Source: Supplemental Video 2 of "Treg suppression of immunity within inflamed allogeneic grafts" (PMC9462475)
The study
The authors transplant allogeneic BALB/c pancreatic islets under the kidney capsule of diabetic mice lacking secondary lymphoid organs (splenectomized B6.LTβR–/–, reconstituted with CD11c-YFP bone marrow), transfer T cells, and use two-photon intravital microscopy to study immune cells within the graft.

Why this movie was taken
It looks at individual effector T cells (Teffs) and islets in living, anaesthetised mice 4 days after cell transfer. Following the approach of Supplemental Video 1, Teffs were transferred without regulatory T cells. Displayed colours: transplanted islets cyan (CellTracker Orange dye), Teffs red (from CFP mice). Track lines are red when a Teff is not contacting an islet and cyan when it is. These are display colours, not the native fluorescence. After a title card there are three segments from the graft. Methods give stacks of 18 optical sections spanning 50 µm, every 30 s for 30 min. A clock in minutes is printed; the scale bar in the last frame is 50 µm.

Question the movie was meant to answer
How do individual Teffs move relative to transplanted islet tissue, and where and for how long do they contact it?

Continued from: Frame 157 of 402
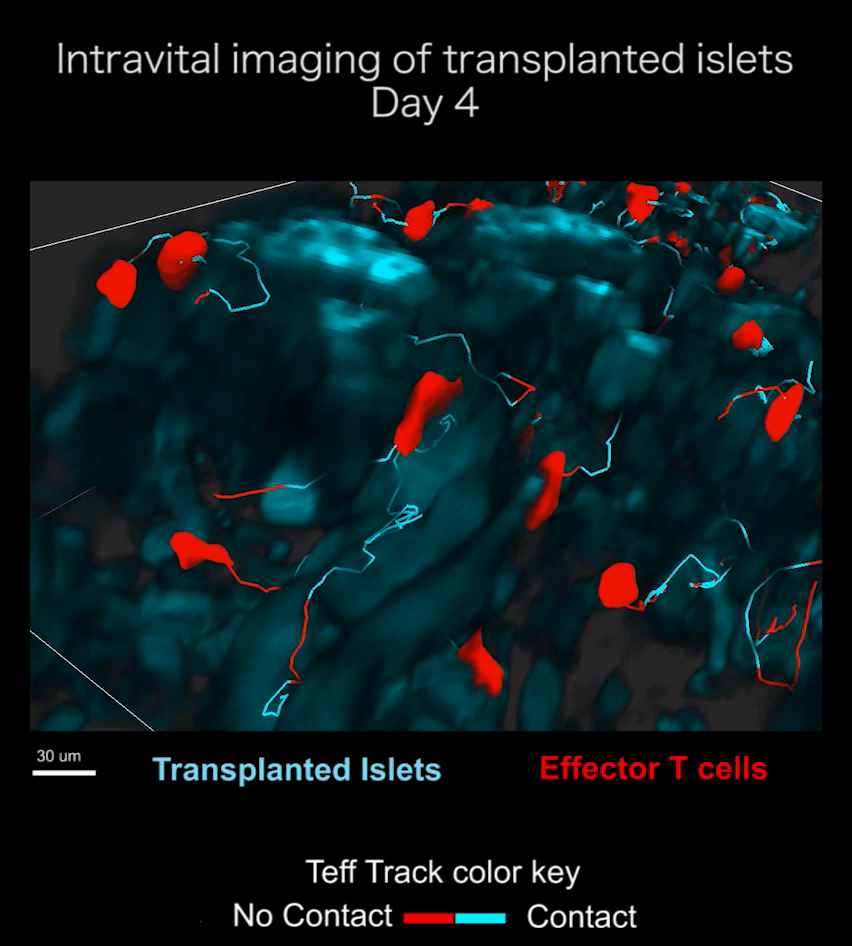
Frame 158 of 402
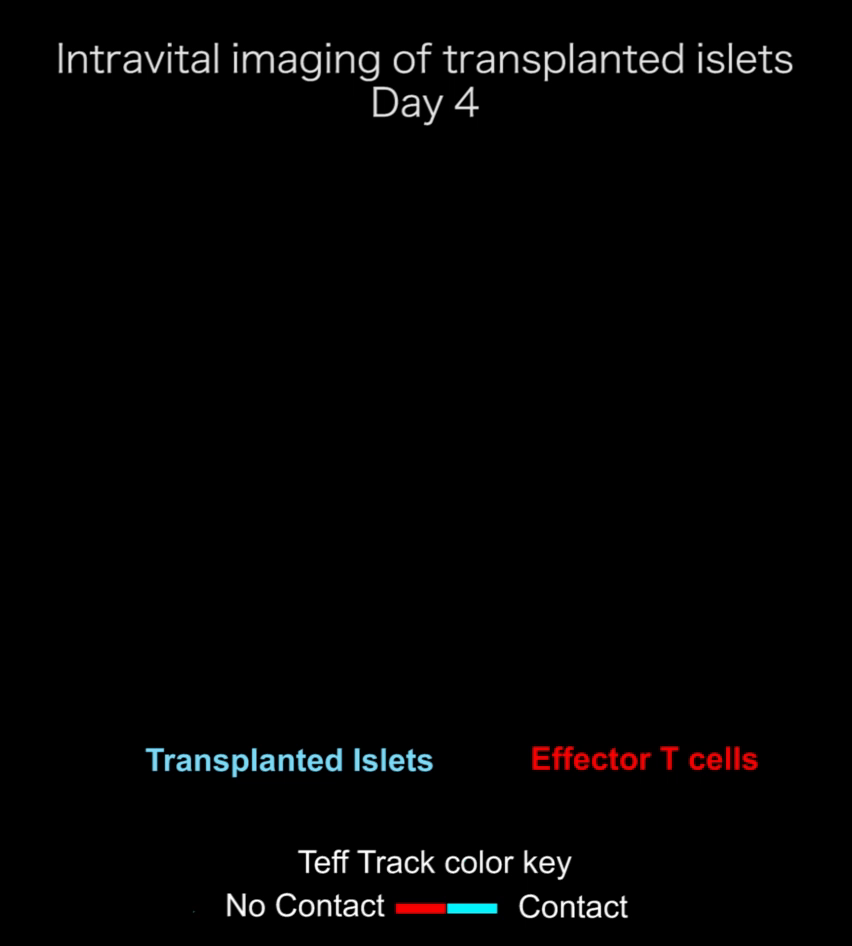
The graft itself has not changed here: Teffs and islets vanish together because the first segment ends, so this is neither cell death nor departure, and contacts still open at the cut have unknown final lengths.

That segment leaves a mixed picture of Teffs at the islet. Some, such as the stationary member of the upper pair, stayed on one patch, while others crawled along islet tissue, crossed gaps and re-engaged, or left. The Teff that crossed the gap paused at the tight knot and then moved on, so being in contact and being arrested are separate states. Antigen receptor signalling probably competes with the crawling machinery, but adhesion or tissue confinement could produce the same pauses. No islet-cell killing was shown.

The next segment may show different cells or another view, so Teff identities should not be carried across the break. It can test whether this mix of holding and crawling recurs elsewhere in the graft.

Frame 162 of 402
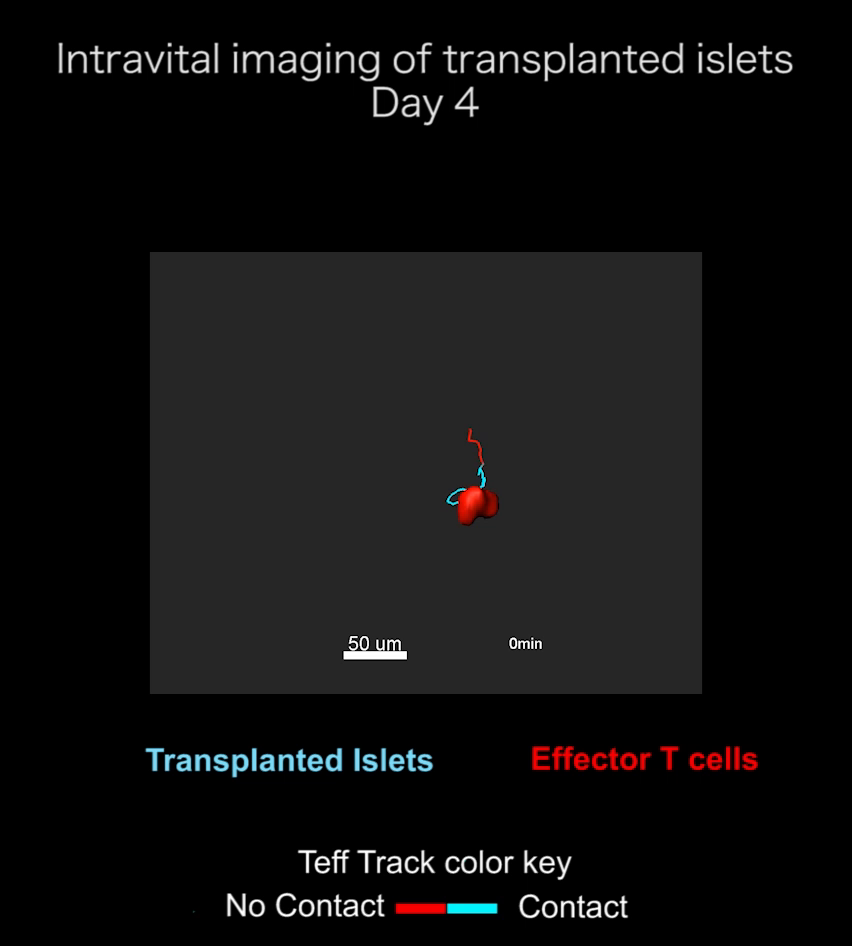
A Teff in a new view sits on the contact portion of its own path at 0 min, so it seems to begin this segment already engaged with islet tissue. The islet is not drawn here, so contact rests on the track coding alone. The contact part is short and folded, with a small loop beside the cell, as expected if the Teff probes one patch rather than crossing the islet. At the far end, a no-contact stretch runs roughly 30 µm away. Because the whole path is shown at time zero, that stretch probably lies ahead, predicting local holding followed by release, though the cell hides part of the track.

The body has two lobes, which could be competing actin protrusions. It spans about 30 µm, wide for one T cell, so surface smoothing or two adjoining Teffs merged in rendering are also possible. No movement has been shown yet.

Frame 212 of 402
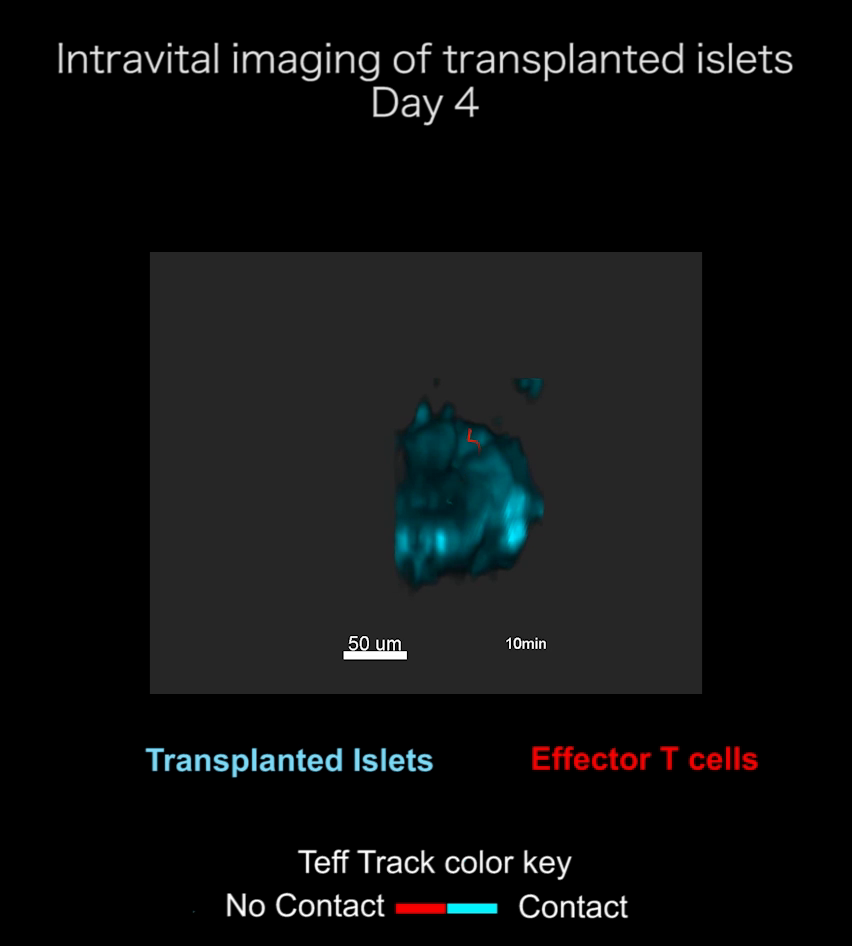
The Teff holds to one patch of islet, then releases and crawls away, as its path predicted. Over the first 8 minutes or so it moves out along the folded contact path and turns back, still lobed. From about 13 min it lingers close to the edge of contact, moving little while its body narrows, and it enters the no-contact stretch only at 24 to 25 min. Contact therefore lasted at least about 24 minutes, since the cell was already engaged at the start, with a net shift of only some 35 µm. Lobes giving way to one long axis suggests competing protrusions resolving into stable polarity, perhaps as adhesion or receptor signalling weakened.

The clock then restarts with the islet drawn, and the matching track end points to the same cell replayed. The islet hides nearly the whole contact path. Part of the Teff shows through the dim islet centre from about 3 to 8 min, most clearly at 6 min as the cell reaches the outer turn of its fold, and then sinks from view. The contact phase thus lay within or behind the islet, while the exit stretch lies in front of it. Infiltration is plausible, but this view alone cannot establish it.

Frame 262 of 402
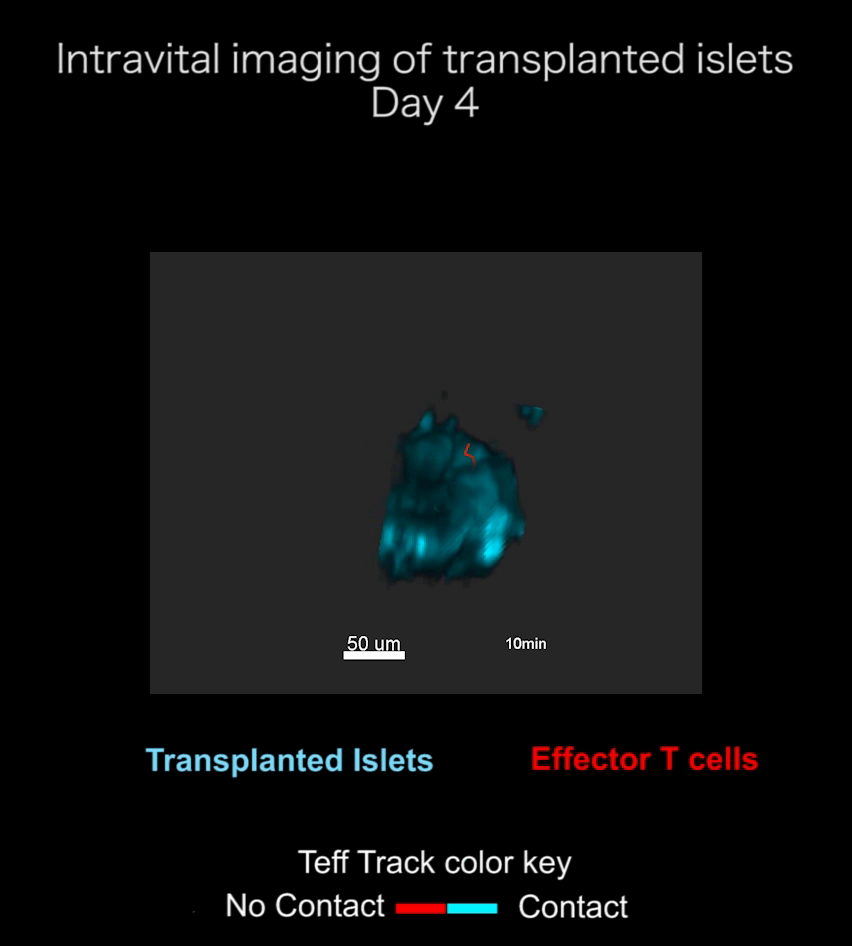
The biology is paused at 10 min while the view turns around the graft, so no Teff movement, contact or release happens here. What the turn adds is depth. At this time the replayed Teff should be in its contact phase, and it stays hidden by the islet from every angle shown. A small curved fragment, probably part of its contact path, briefly shows through a dim region of the islet centre, some 40 µm from the exit stretch. The no-contact stretch stays in view and keeps its place beside a furrow bordering an islet lobe, so it probably lies close to the islet's outer face.

Together these favour a Teff embedded in the islet, or in a deep fold of it, that later leaves toward the surface. Infiltration becomes somewhat more plausible, but the turn is too limited to exclude a Teff behind the islet. The exit stretch can overlie islet tissue and still count as no contact if a gap separates them in depth.

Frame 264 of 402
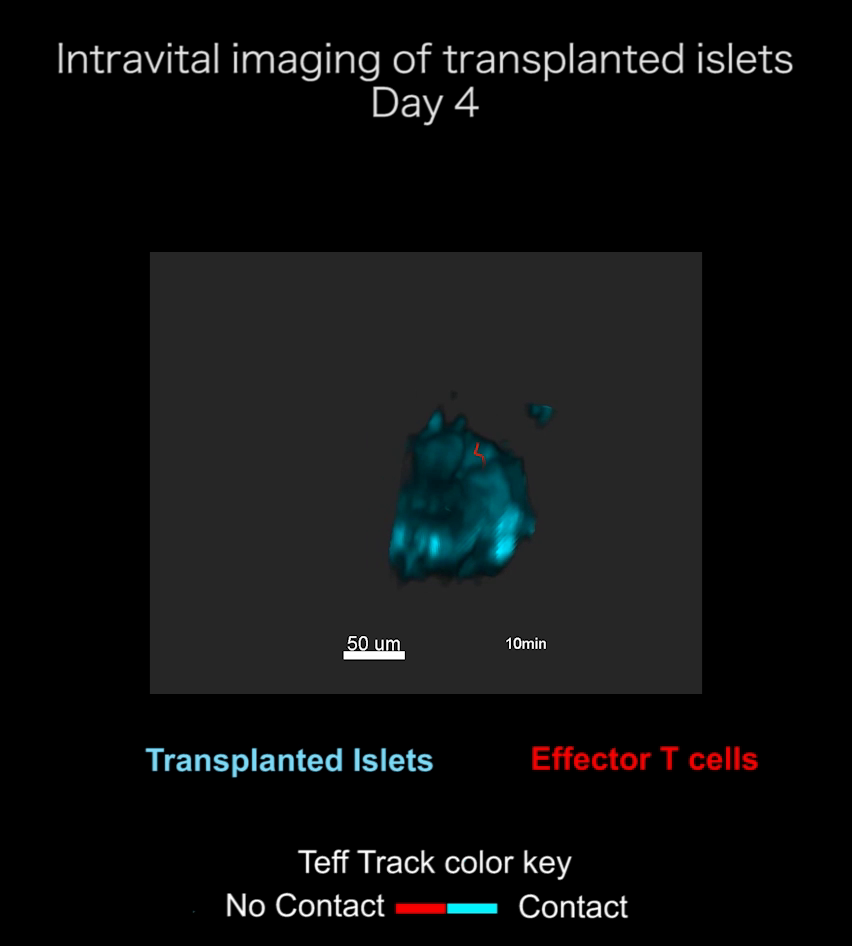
The Teff and islet do not change over this interval: the clock stays at 10 min, and the islet, its small outlying piece and the Teff's exit path shift together as the view keeps turning. This shift is therefore neither crawling by the Teff nor movement of the graft.

The Teff, which the earlier run of this segment showed in its contact phase at this time, is still hidden by islet tissue. The tiny fragment in the dim islet centre, probably part of its contact path, persists at the same place within the islet, while the exit stretch stays beside the lobe's furrow. That agrees with a Teff held within the islet or in a deep fold of it, but the view has turned too little to add real weight to infiltration over a position behind the islet. How long contact lasts, and how the cell leaves, must wait until time resumes.

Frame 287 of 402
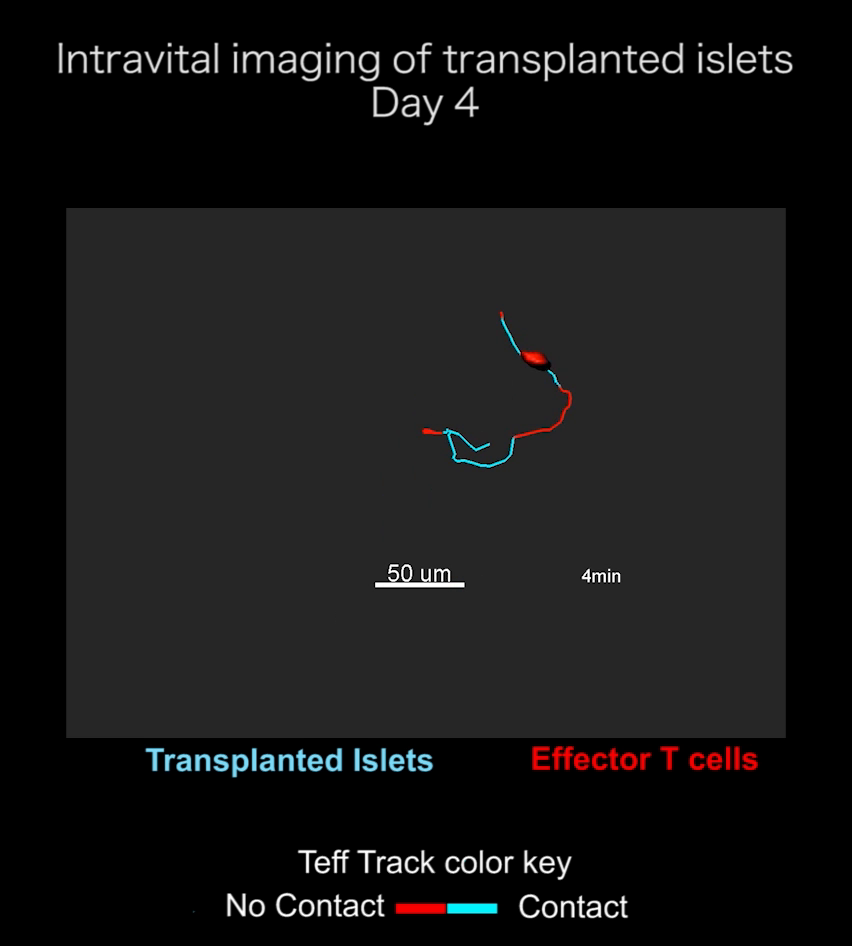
The Teff finally leaves its sheltered contact site and comes out on the visible face of the islet. It is still hidden at 21 min, its front edges out at the inner end of the no-contact stretch at 24 min, and by 28 min the body covers most of that path. The view no longer turns, so the cell itself moved. This replay agrees with the earlier run, in which contact ended at 24 to 25 min. It strengthens the case for embedding in the islet or a deep fold, though passage from behind remains possible.

A new segment then opens without the islet drawn. At 4 min an elongated Teff, probably polarized for crawling, sits on a contact stretch near one end of a path more than 200 µm long. If it started there, it has covered about 35 µm, suggesting fast crawling during contact. The path joins separate contact stretches across a no-contact gap of about 50 µm, so it predicts release and re-engagement, not yet shown.

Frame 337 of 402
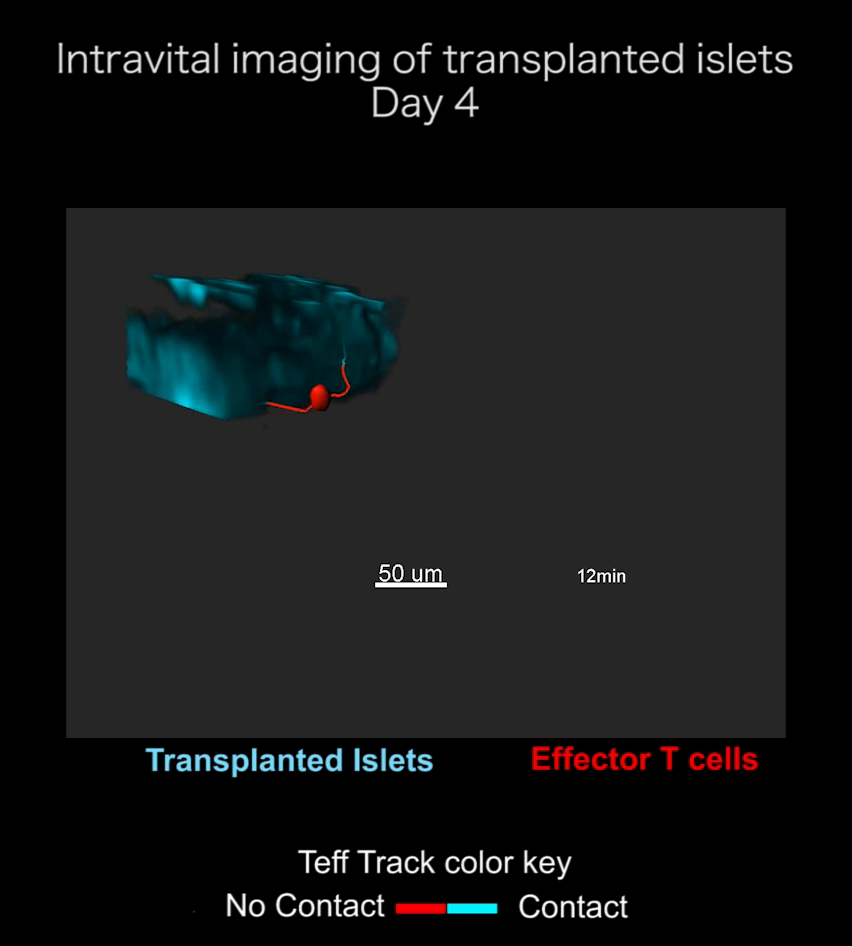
The Teff leaves the islet, crosses a gap and re-engages it, crawling nearly all the time. In the run without the islet drawn, its first contact ends at 9 to 10 min. It crosses the gap of about 50 µm in some 5 minutes, meets islet again at 14 to 15 min and keeps moving along the second contact stretch for 7 to 8 minutes. At 22 to 23 min it slips onto a short no-contact spur, turns back and is in contact once more by 27 to 28 min. It covers about 4 to 9 µm per minute in contact and about 10 in the gap, so contact slows this cell at most modestly and never arrests it for long. Antigen signalling too weak to stop it, or scanning by adhesion alone, could explain this.

The clock then restarts with the islet drawn. Part of the Teff shows near the start of its path at 0 to 1 min, islet tissue hides it by 5 min, and it emerges at the islet's outer flank at about 8 min. By 12 min it is a compact oval partway along the gap. The tilted view puts the no-contact path outside the islet's side, with both ends running into tissue. The contact path stays largely hidden from above and from the side, which favours travel within the islet or a deep fold.

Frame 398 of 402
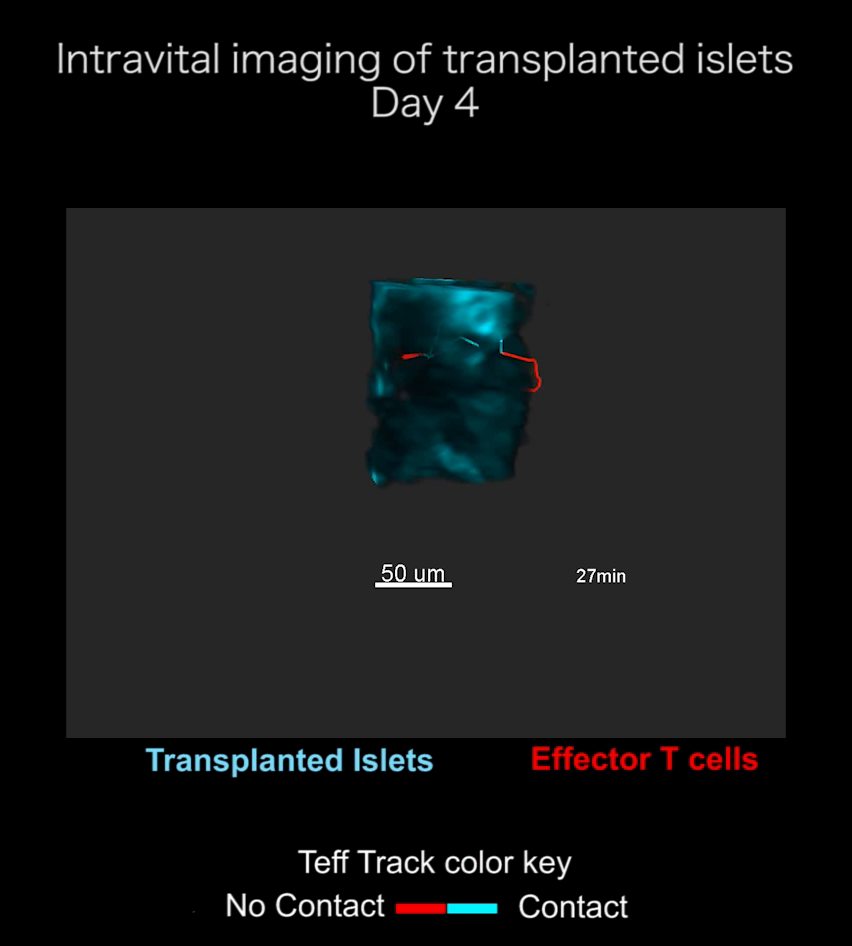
The Teff leaves the islet's outer flank and re-enters islet tissue, repeating with the islet drawn what its earlier run showed. By 14 min the oval body is gone from the exposed no-contact stretch, which stays in plain view, and from then until about 18 min it is hidden. At 19 min a body shows dimly through islet tissue, where the earlier run puts this cell at the far bend of its second contact stretch, so it is most likely the same Teff lying beneath or within the islet. At 21 to 22 min it surfaces at the junction with the short no-contact spur, at 23 to 25 min it thickens the spur's outer end, at 26 min it slides back, and by 27 min it is hidden again.

The second contact therefore lasted about 7 to 8 minutes, followed by an excursion of about 3 minutes and a turn back. The cell kept crawling after re-engagement instead of arresting, perhaps because adhesion or receptor signalling was too weak to stop it. The spur lies in a dim region, perhaps a cleft, vessel or dye-poor tissue. Its course out of sight between visible crossings fits travel through the islet, though a deep fold could hide it as well. No islet-cell killing is shown.

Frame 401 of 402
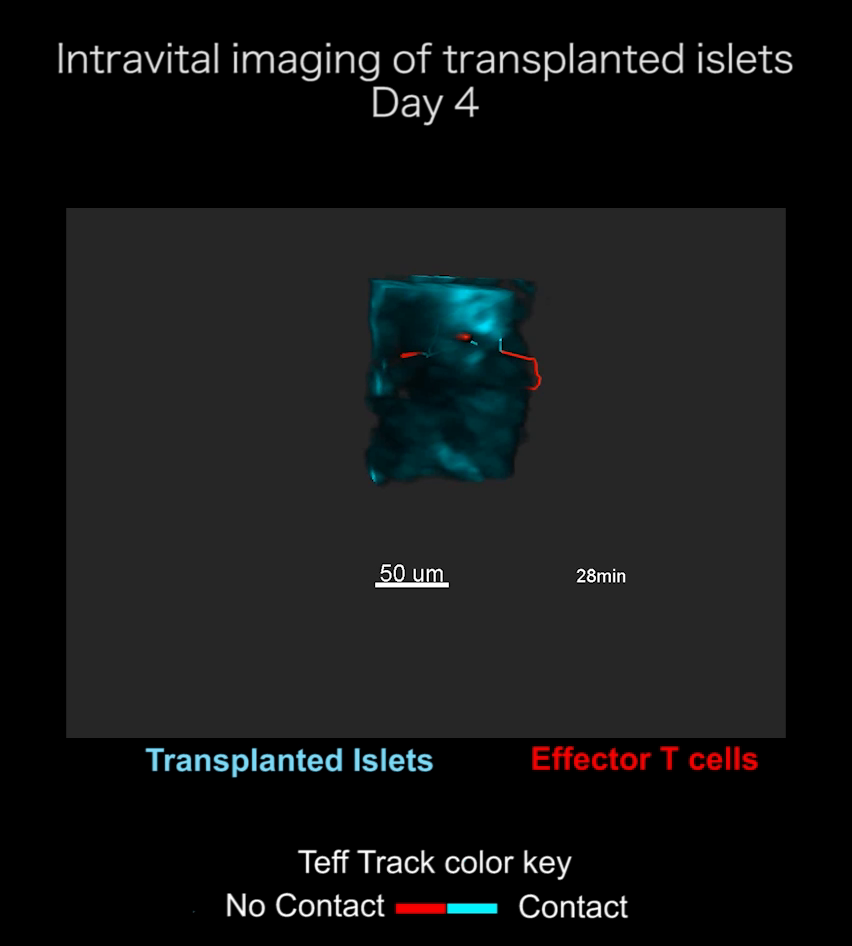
The Teff is back at islet contact as the recording ends. By 28 min a body about 10 µm wide emerges through islet tissue and covers one end of a short contact stretch, after only a faint trace there moments earlier. The islet-free run places this cell on the same stretch at 28 min, after its turn back from the no-contact spur, so this is most likely the same Teff making its third contact rather than a second cell. Because it was hidden between the spur and this site, it probably crawled back through the islet or along a deep fold and now comes toward its near face.

The body lies roughly 35 µm from the outer end of the spur, so the cell reversed and covered this distance within a few minutes. A turn back onto islet could reflect attraction, adhesion or simple confinement by the tissue.

Contact is still open at the end, so its full duration is unknown. Across the movie, Teffs hold, crawl in contact, leave and sometimes return; adhesion, antigen signalling and confinement could all contribute, and no islet-cell killing is shown.

